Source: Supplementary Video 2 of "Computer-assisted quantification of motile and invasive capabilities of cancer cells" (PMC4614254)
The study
The authors build 2D and 3D cell assays with automated image analysis to measure the motility of medulloblastoma (paediatric brain tumour) cells, and test how growth factors and inhibitors affect it.

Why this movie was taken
It is a live view of the microbead assay, in which cells grown as a monolayer on a Cytodex microcarrier bead are embedded in a 3D bovine collagen I matrix. The cells are human DAOY medulloblastoma cells stably expressing lifeact-EGFP, which labels F-actin, here stimulated with 20 ng/ml HGF. A companion movie shows unstimulated cells. Single panel, EGFP fluorescence in inverted greyscale (darker means more signal), 20x objective on a fluorescence microscope. One image every 30 min for 18 h (37 frames); clock printed at lower right, scale bar 50 µm.

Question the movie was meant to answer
How do cells on the bead behave over 18 h in collagen with HGF: do their position, shape and F-actin signal change, and if so when, and in which direction relative to the bead surface?

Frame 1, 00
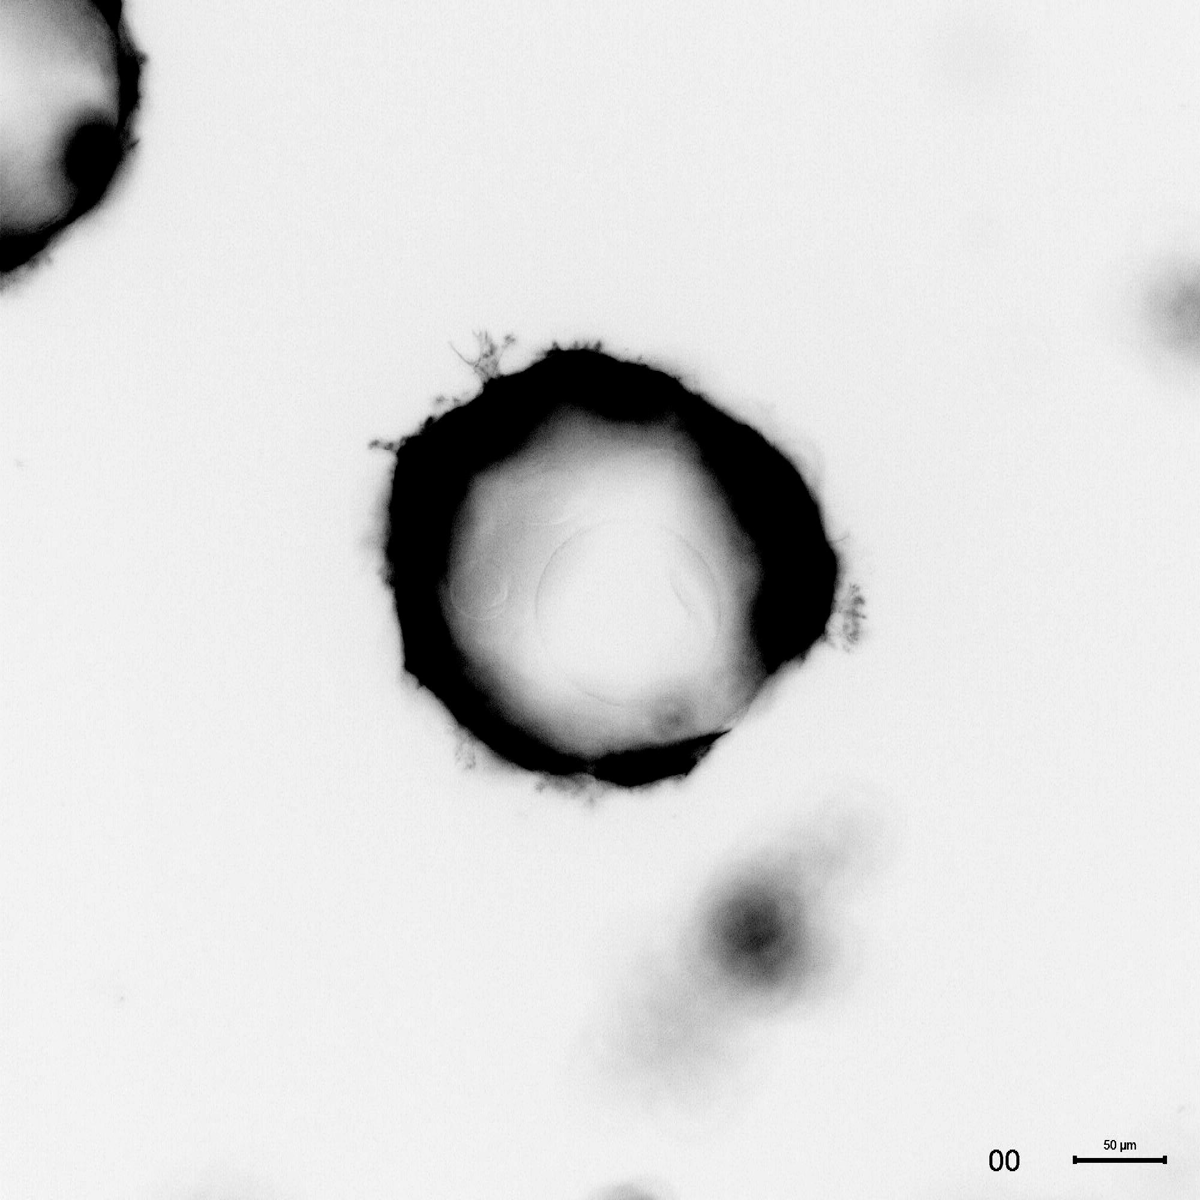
DAOY medulloblastoma cells are wrapped around a Cytodex bead as a curved layer, and the collagen I around them offers a fibrous matrix to invade. Lifeact-EGFP binds their F-actin, so it reports both the contractile cortex and the protrusions. In other work, HGF activates the receptor tyrosine kinase c-Met, which signals through Ras-MAPK, PI3K and Rac to drive actin polymerisation, loosen cell contacts and promote migration. The experiment asks whether HGF makes these cells leave the bead and move outward into the collagen.

At the start the cells are still bead-bound. Bead and cells together measure roughly 230 to 240 µm across, around a bead of about 195 µm, so the signal reaches some 10 to 30 µm past the bead surface. It forms an almost continuous band, with one stretch bare or very thinly covered, and no cell body clearly extends from this bead into the gel. The band is saturated and partly blurred, so its true depth, stress fibres and cell borders cannot be read. The cells are not inert, however: several extend short, branched, actin-containing processes, up to about 25 µm long, probably exploring or gripping collagen fibres. Some of the tufts could instead be retraction remnants or shed membrane. The neighbouring bead's cells also hug its surface. Blurred signal elsewhere comes from cells or beads at other depths, so it is not evidence of invasion.

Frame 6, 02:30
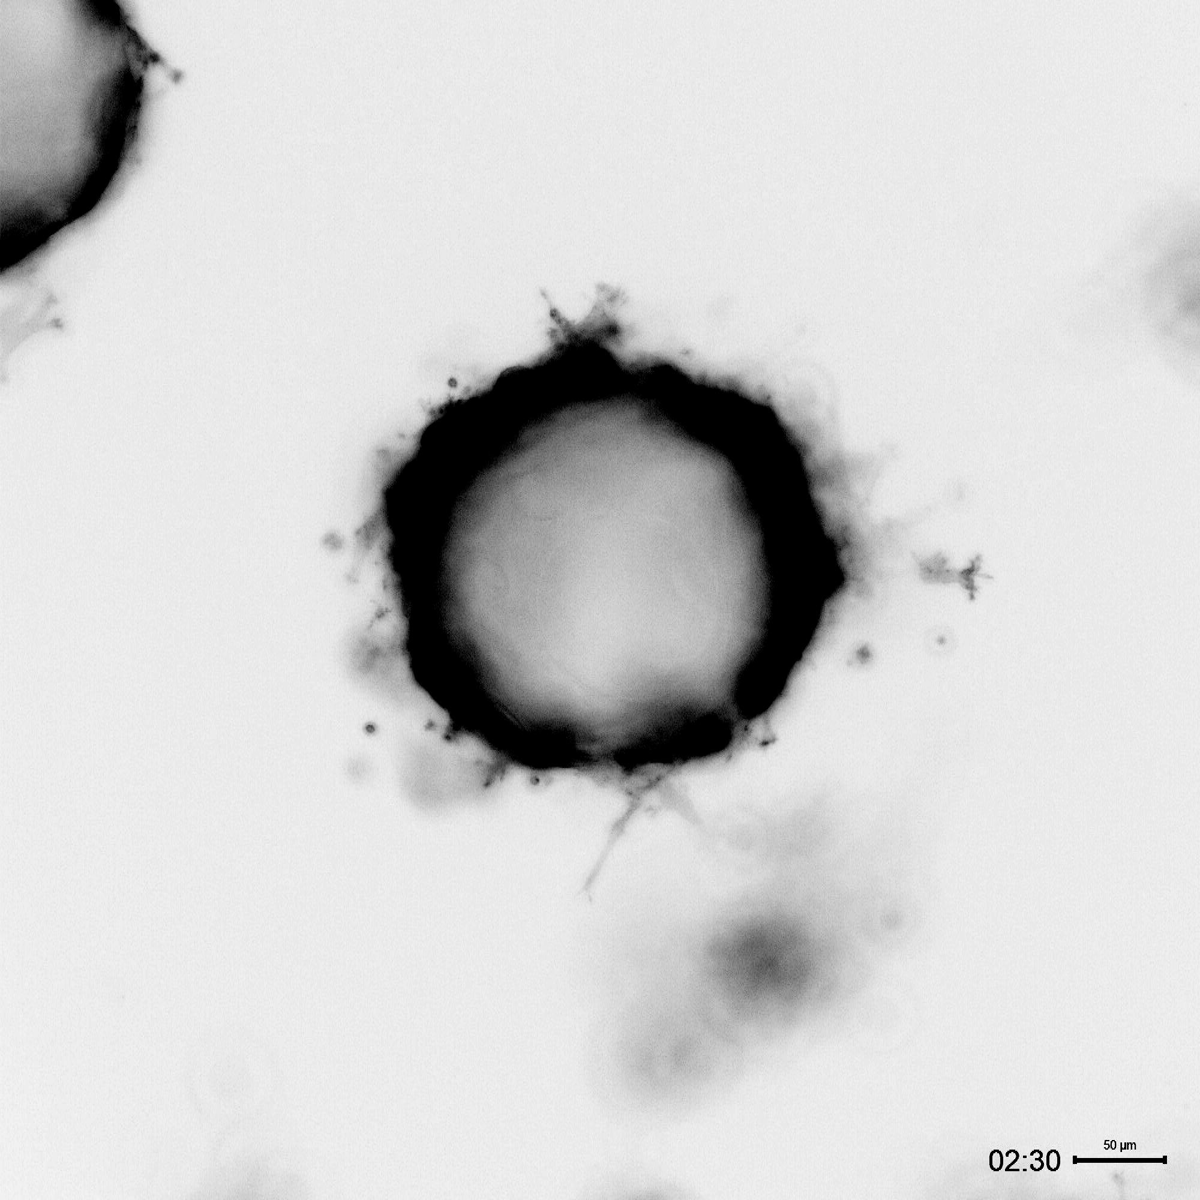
The cells have begun probing outward into the collagen, but their bodies stay on the bead. From a branched tuft on one flank, a cell probably built the process that stood about 55 µm out by 01:30 and now ends roughly 80 µm from the band in a forked, actin-rich tip. Its faint shaft probably lies partly out of focus. Another process, on the underside, has reached about 65 µm since 01:30, while the tuft at the top has gained a broader base. Such growth points to active extension rather than retraction remnants at these sites. HGF-driven Rac and PI3K signalling could fuel it, with the tips gripping collagen, but only the unstimulated movie can test HGF's role.

Cells also moved along the bead: the bare stretch narrowed by 01:00 and is now mostly covered, probably by spreading neighbours. The greyer bead face may reflect more cell cover or a focus shift. Round dots outside could be fragments or protrusions crossing the focal plane; none shows a cell escaping.

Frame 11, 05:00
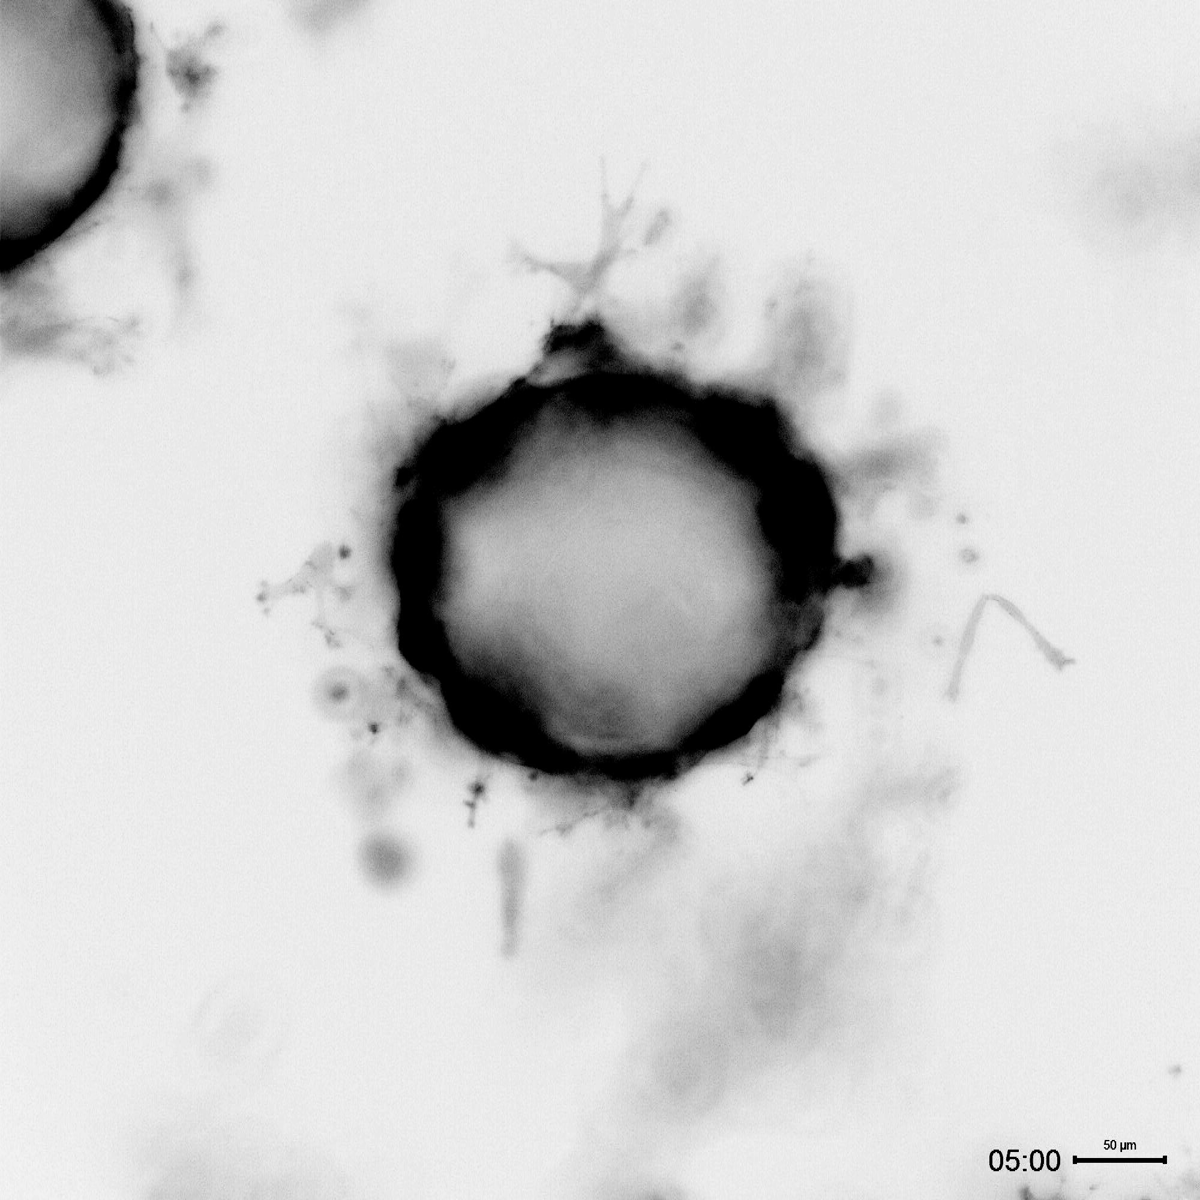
Invasion has moved from probing to the first cell bodies coming off the bead. At the top, a branched process grew through 03:30; a dense, actin-rich mass, probably the cell body, then rose behind it from 04:00, opening a paler gap above the bead by 04:30. Its branches now reach about 115 µm beyond the main band, so this cell extends first and pulls its body after, as in mesenchymal invasion elsewhere. A second mass bulges about 25 µm from the flank on a narrow neck, probably a cell still anchored by its rear.

Farther out on that flank, the forked tip has opened into a V with arms of nearly 60 µm, its farthest end about 135 µm from the band. The arms probably follow collagen fibres, but with no visible body or link, a fragment remains possible.

Cells on the opposite side and the neighbouring bead also extend outward. The long underside process had vanished by 03:00, so extension there was either reversed or lost from focus. HGF-Met signalling fits this outward movement but remains untested here.

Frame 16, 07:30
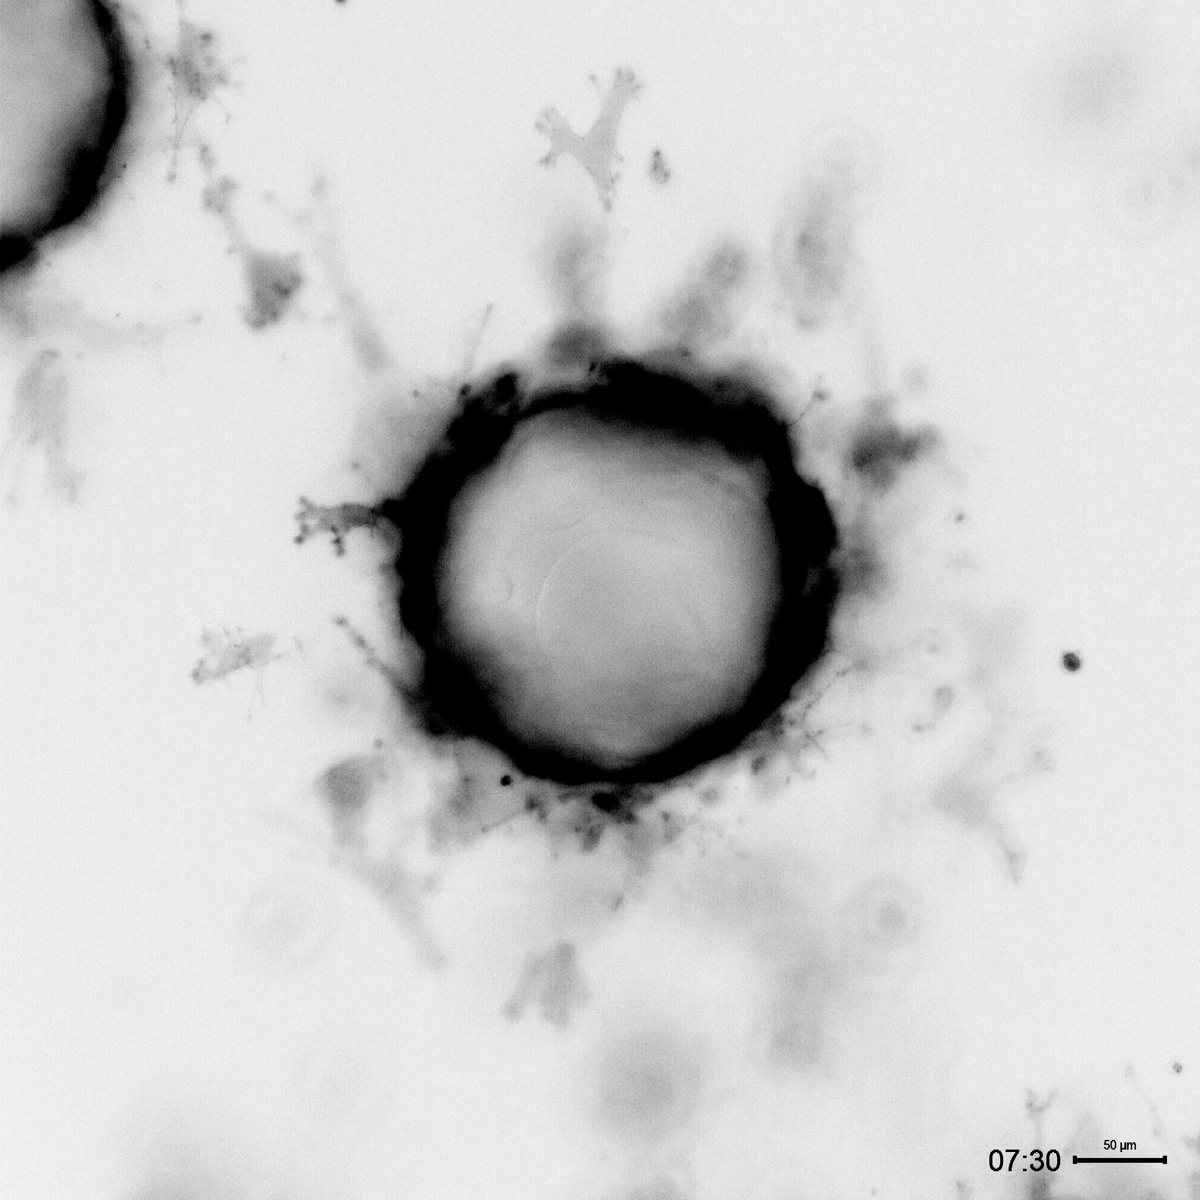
Invasion now involves whole cells, several well clear of the bead. Below it, a process linked to the bead from about 05:30 to 06:30 gave way by 07:30 to a compact, wedge-shaped body about 110 µm out with no visible link. A cell probably moved its body along this process and released its rear, though the link may be out of focus. From the neighbouring bead, another body travelled into the gap between beads, trailing a thin process.

At the top, the branched front advanced from about 115 to 160 µm and widened into a Y; the dense mass behind it blurred by 06:00, so its body cannot be followed with confidence. On the flank opposite the V, a new cell emerged from 06:00 and now extends a branched process about 55 µm.

The V did not lead an invasion: by 06:00 only a dense, stationary dot remained at its outer tip, probably a collapsed fragment. The necked flank mass also lost definition by 06:30, by return or defocus. The cell band thins near the top, consistent with departure or redistribution.

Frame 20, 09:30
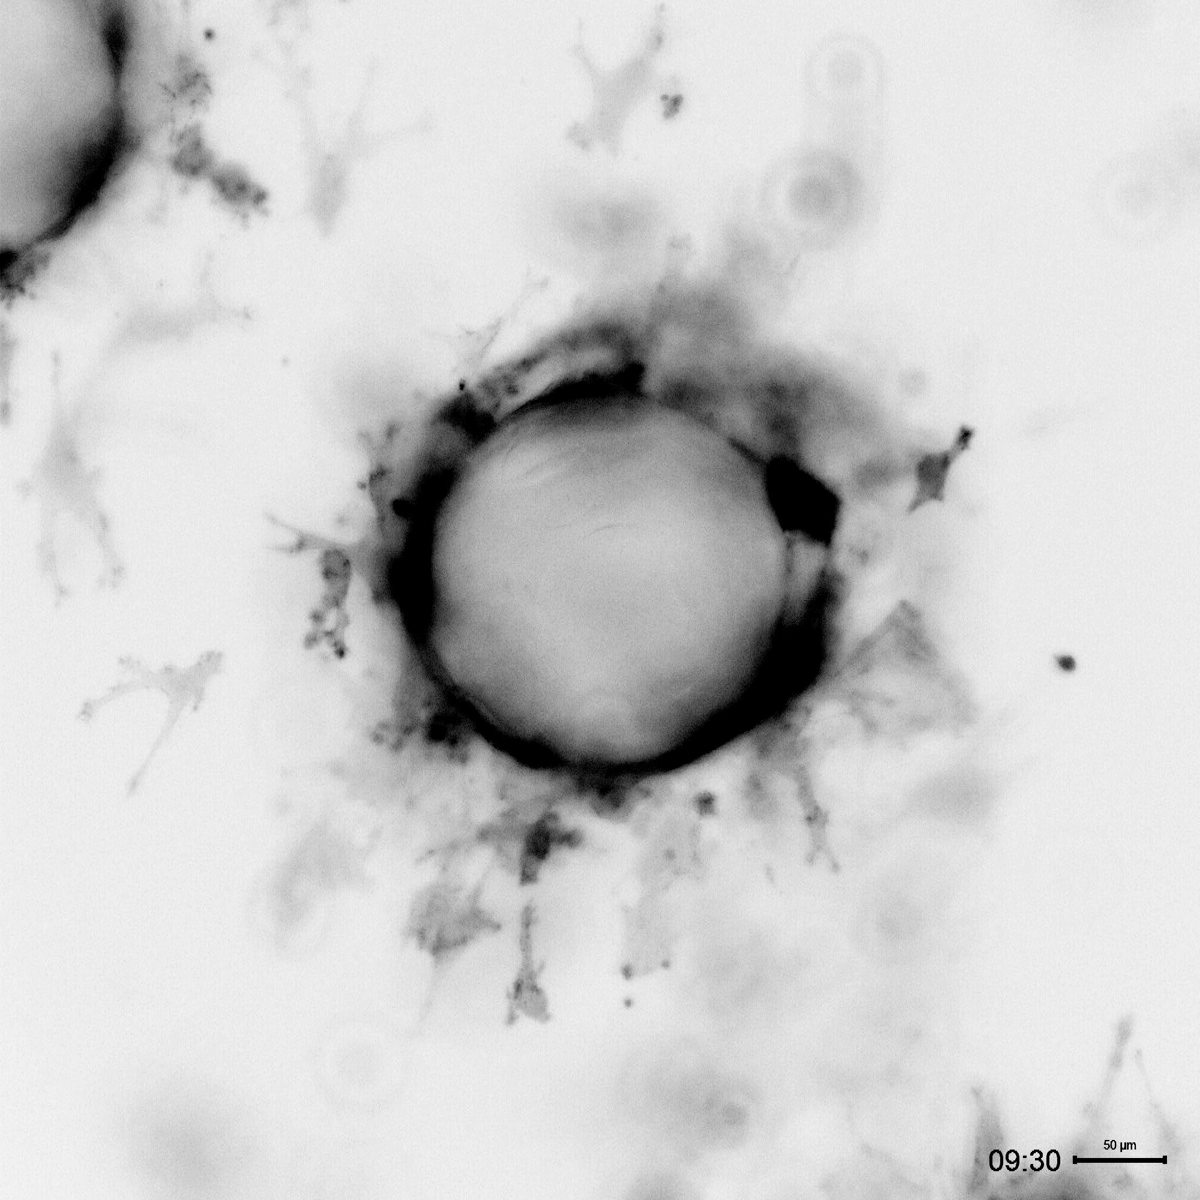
The cell layer is now breaking up as DAOY cells pull away from the bead and one another. A gap opens on the V's flank from about 08:00, leaving a dense block of still-attached cells beside it. By 09:30 the adjoining upper band has thinned beneath a blurred mass of cells, and a strand has lifted off nearby, anchored at its ends. Weakening cell-cell and cell-bead adhesion probably permits this, though focus may exaggerate the thinning.

Detached cells mostly keep moving outward: the Y-shaped cell's front is now about 195 µm out, and a branched cell on the opposite flank advanced roughly 35 µm. The newer cell there has brought its body off the bead.

Invasion is not one-way, however. The wedge-shaped cell below lengthened outward until 09:00, then drew its outer end back over 50 µm. The cell between beads turned back toward its own bead, rounded up at 09:00 and now appears as two adjoining lumps, probably a division, though respreading is possible.

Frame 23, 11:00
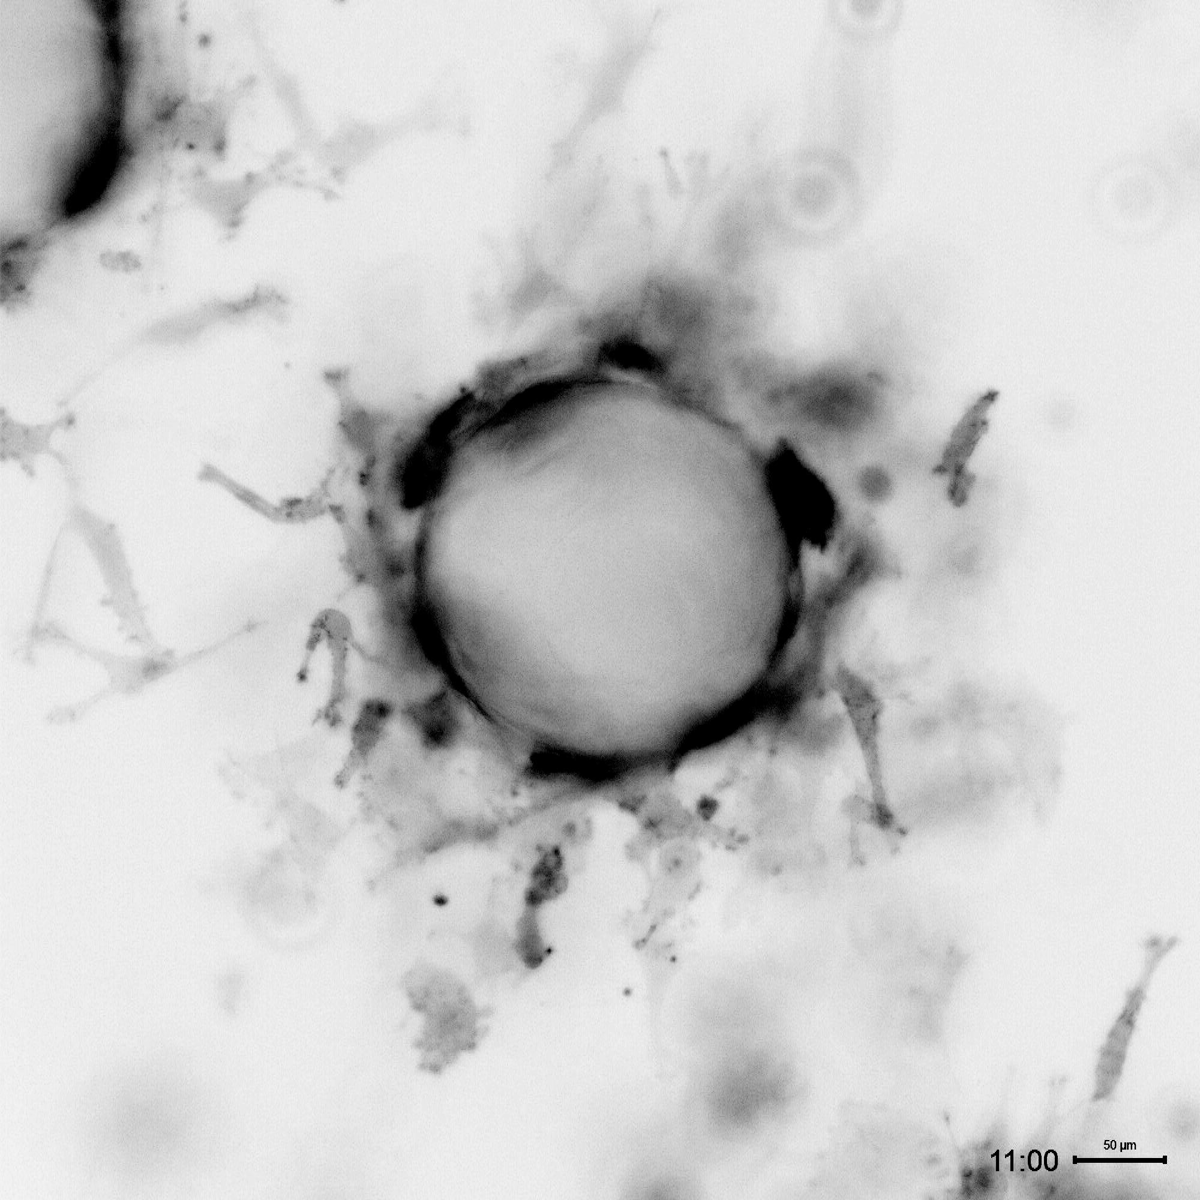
The remaining DAOY layer is fragmenting into islands as more cells become elongated, separate invaders. A gap opens between the upper-left and left cells by 10:30, and by 11:00 the band is reduced to dense clusters joined by thin cover; the block on the V's flank stays put. Loss of cells and tightening of those left behind could both contribute.

Beside the thinned lower flank, a process rooted in a dense mass against the band stands out at 10:30, and by 11:00 a spindle cell about 90 µm long is there, clear of the layer. It probably pulled its body out along that process. A fan-shaped sheet farther along this flank had already given way by 10:00, so it need not be the source. On the opposite flank, one cell's leading process reaches about 45 µm farther out, perhaps gripping collagen.

Below, a broad cell travels roughly 55 µm outward, then becomes compact and loses its long processes, while its neighbour's outer end had already withdrawn about 30 µm by 10:00. The two lumps beside the other bead flatten by 10:00 and remain two separate, spread cells at 11:00, so the rounding at 09:00 was very probably a mitosis. The Y-shaped cell narrows and blurs without clear advance.

